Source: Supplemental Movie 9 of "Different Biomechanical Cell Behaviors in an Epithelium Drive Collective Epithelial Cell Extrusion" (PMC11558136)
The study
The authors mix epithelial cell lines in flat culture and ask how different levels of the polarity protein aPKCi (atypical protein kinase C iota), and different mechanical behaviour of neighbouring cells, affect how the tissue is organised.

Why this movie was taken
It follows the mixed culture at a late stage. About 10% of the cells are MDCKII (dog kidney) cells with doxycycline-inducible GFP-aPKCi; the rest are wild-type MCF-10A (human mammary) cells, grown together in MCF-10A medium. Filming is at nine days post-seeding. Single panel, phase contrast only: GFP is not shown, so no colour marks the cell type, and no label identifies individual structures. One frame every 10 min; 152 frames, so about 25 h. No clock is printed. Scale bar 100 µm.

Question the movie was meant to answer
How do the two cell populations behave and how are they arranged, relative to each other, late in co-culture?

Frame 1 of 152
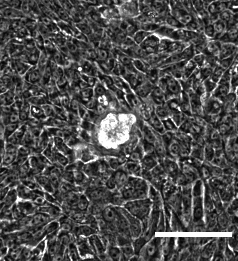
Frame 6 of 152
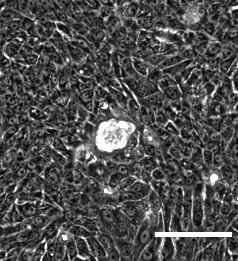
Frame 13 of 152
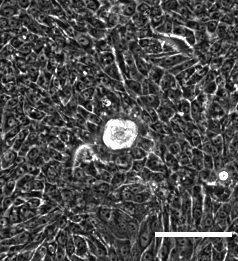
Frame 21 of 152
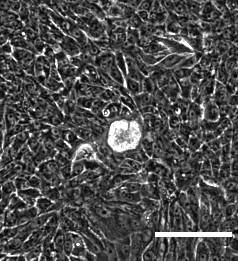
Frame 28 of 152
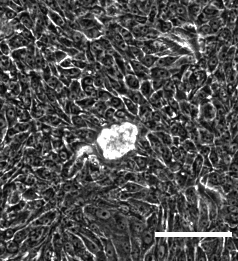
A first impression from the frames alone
A whole multicellular mound tips in steps, then leaves a sheet that is already closed beneath it. Frames: the cluster, about 45-50 µm across, stays in place for hours, changes outline abruptly at 27-28, 33-34 and 39-40 while neighbouring cells do not jump, and is gone at 42. Nucleated, bordered cells fill its footprint at once. Inference: neighbours could not close so wide a gap in 10 min, so the sheet had undercut the mound, which was held by a small contact. This would be loss of a whole cell group as a late step of segregation, with closure before detachment, unlike single-cell extrusion in which neighbours close as the cell leaves. Whether the cluster was MDCKII, or had settled from the medium, is not shown.

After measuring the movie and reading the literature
Cell ball leaves an already closed sheet
In one filmed event, a ball of aPKCi-overexpressing kidney cells shifted in sudden steps on top of a mammary-cell sheet and vanished within ten minutes without the surrounding cells moving inwards, so no large hole was under it; how it came to lie there was not filmed.

The cause was not filmed. Movie 9 starts with the ball already lying on the sheet, and this is one event in one movie; none of four other movies opened shows a release.

In these mixed cultures, kidney cells overexpressing aPKCi sort into islands among MCF-10A mammary cells, round up and leave. The first reader saw one ball shift in jumps and vanish from a sheet that looked complete. That observation holds. The ball, 45 µm across, usually moves 2.3 µm per frame but jumps 9-15 µm in 4 of 40 intervals, while the sheet moves half a pixel or less. Between frames 41 and 42 it goes, and bordered, nucleated cells fill its place.

Had neighbours closed a hole that size, cells at 34 px radius would have shifted inwards 5.2 px. Synthetic closures are recovered; the movie gives -0.02 px, and 0 of 24 sites moved in by more than 2 px. The test would detect a hole of about 15-20 µm but not a smaller one, and closer rings are noisier. Patches the ball crossed look unchanged, but only 3 of 9 comparisons beat every null. So a large hole is excluded; a small stalk is not. The permanently covered core, about 23 µm wide, limits a fixed contact but does not show one.

Origin stays open. The authors call the event delamination, and their Fig 2G spheroid sits above a nucleated, GFP-free plane, which favours undercutting. But the Movie 10 cluster and the day-9 cluster of Fig 3D still have a GFP-positive base with a gap beside it, and cells round this ball show little of the edge alignment of Movie 8 (0.05-0.17 against 0.42-0.58, though Movie 8 ends at 0.17). A ball released elsewhere that rested here fits equally well. I put both at about 45%.

The reader's contrast with single-cell extrusion is wrong: MDCK neighbours seal beneath a single dying cell before its apical side closes (PMC7810754).

The source paper already prints the event. Fig 2F matches frames 41 and 42 by eye, with GFP in the ball and none 10 min later, and is presented as caspase-negative. That settles the identity the reader left open. The text, read in full, does not mention steps, holes or timing of closure.

What is left is modest: a measurement, n = 1, that a live cell group left without a hole of about 15-20 µm or more closing behind it. Live z-stacks with GFP from day 7 would show whether neighbours meet beneath first.

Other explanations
1. (b) A GFP+ ball released elsewhere came to rest on intact MCF-10A sheet and left again (about 45%, level with (a)). For: weak edge alignment, no remnant in the footprint, steps like a loose object, other bright free bodies crossing the field. Against: it stayed within a few tens of µm for about 6.8 h; no landing is filmed. This is the first reader's own refuter and cannot be excluded.
2. Neighbours closed a hole of cluster size within 10 min (<3%): tracking with positive control. The test assumes neighbours shift as area is conserved; pure spreading of edge cells would not move the ring, but nuclei and borders across the footprint at frame 42 argue against it (inference). A stalk-sized hole (<15 µm) closing at release: not excluded.
3. Broad substrate attachment until the end, as the Movie 10 cluster has (<3% for this ball).
4. Dropped frames, focus change or stage jump (<2%).
5. Dead clump (<5%): GFP+ and presented as caspase-negative in Fig 2F; that panel is low-resolution here.

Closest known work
Nearest: PMC11558136 (opened; source). Same event and field in Fig 2F, GFP-free basal plane in Fig 2G. Left as new: the stepwise motion and the measurement that no hole of about 15-20 µm or more closed at release, n = 1.
PMC7810754 (opened, passages): in MDCK, complete basal sealing beneath laser-induced dying cells within 30 min, before apico-lateral area falls. Same: closure beneath comes first. Differs: single apoptotic cell. It contradicts the first reader's contrast with single-cell extrusion.
PMC6137025 (opened, passages): ovarian cancer cells detach spontaneously as clusters that resist anoikis. Same: group detachment. Differs: one cell population; the passages read do not mention a sheet closed beneath.
PMC5282066 (not opened, listing only): interface contractility, cysts and cell elimination in Drosophila.
PMC6398478 (not opened, listing only): MDCK monolayers detach from a curved shell by contractile stress.

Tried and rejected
Cluster-sized hole closed within 10 min: rejected, with sensitivity curve. My earlier guess that the tracker would miss only holes of a few µm was wrong; its limit is about 15 µm. Splice or stage artefact: rejected. Patch comparisons: only 3 of 9 beat all nulls, so they are supporting evidence only. Edge alignment as a test of origin: not decisive; Movie 8 centres were hand-read. Nuclei beneath the cluster in Movie 11: no z-stack, cannot tell. Repeat of release in other movies: 0 of 4.

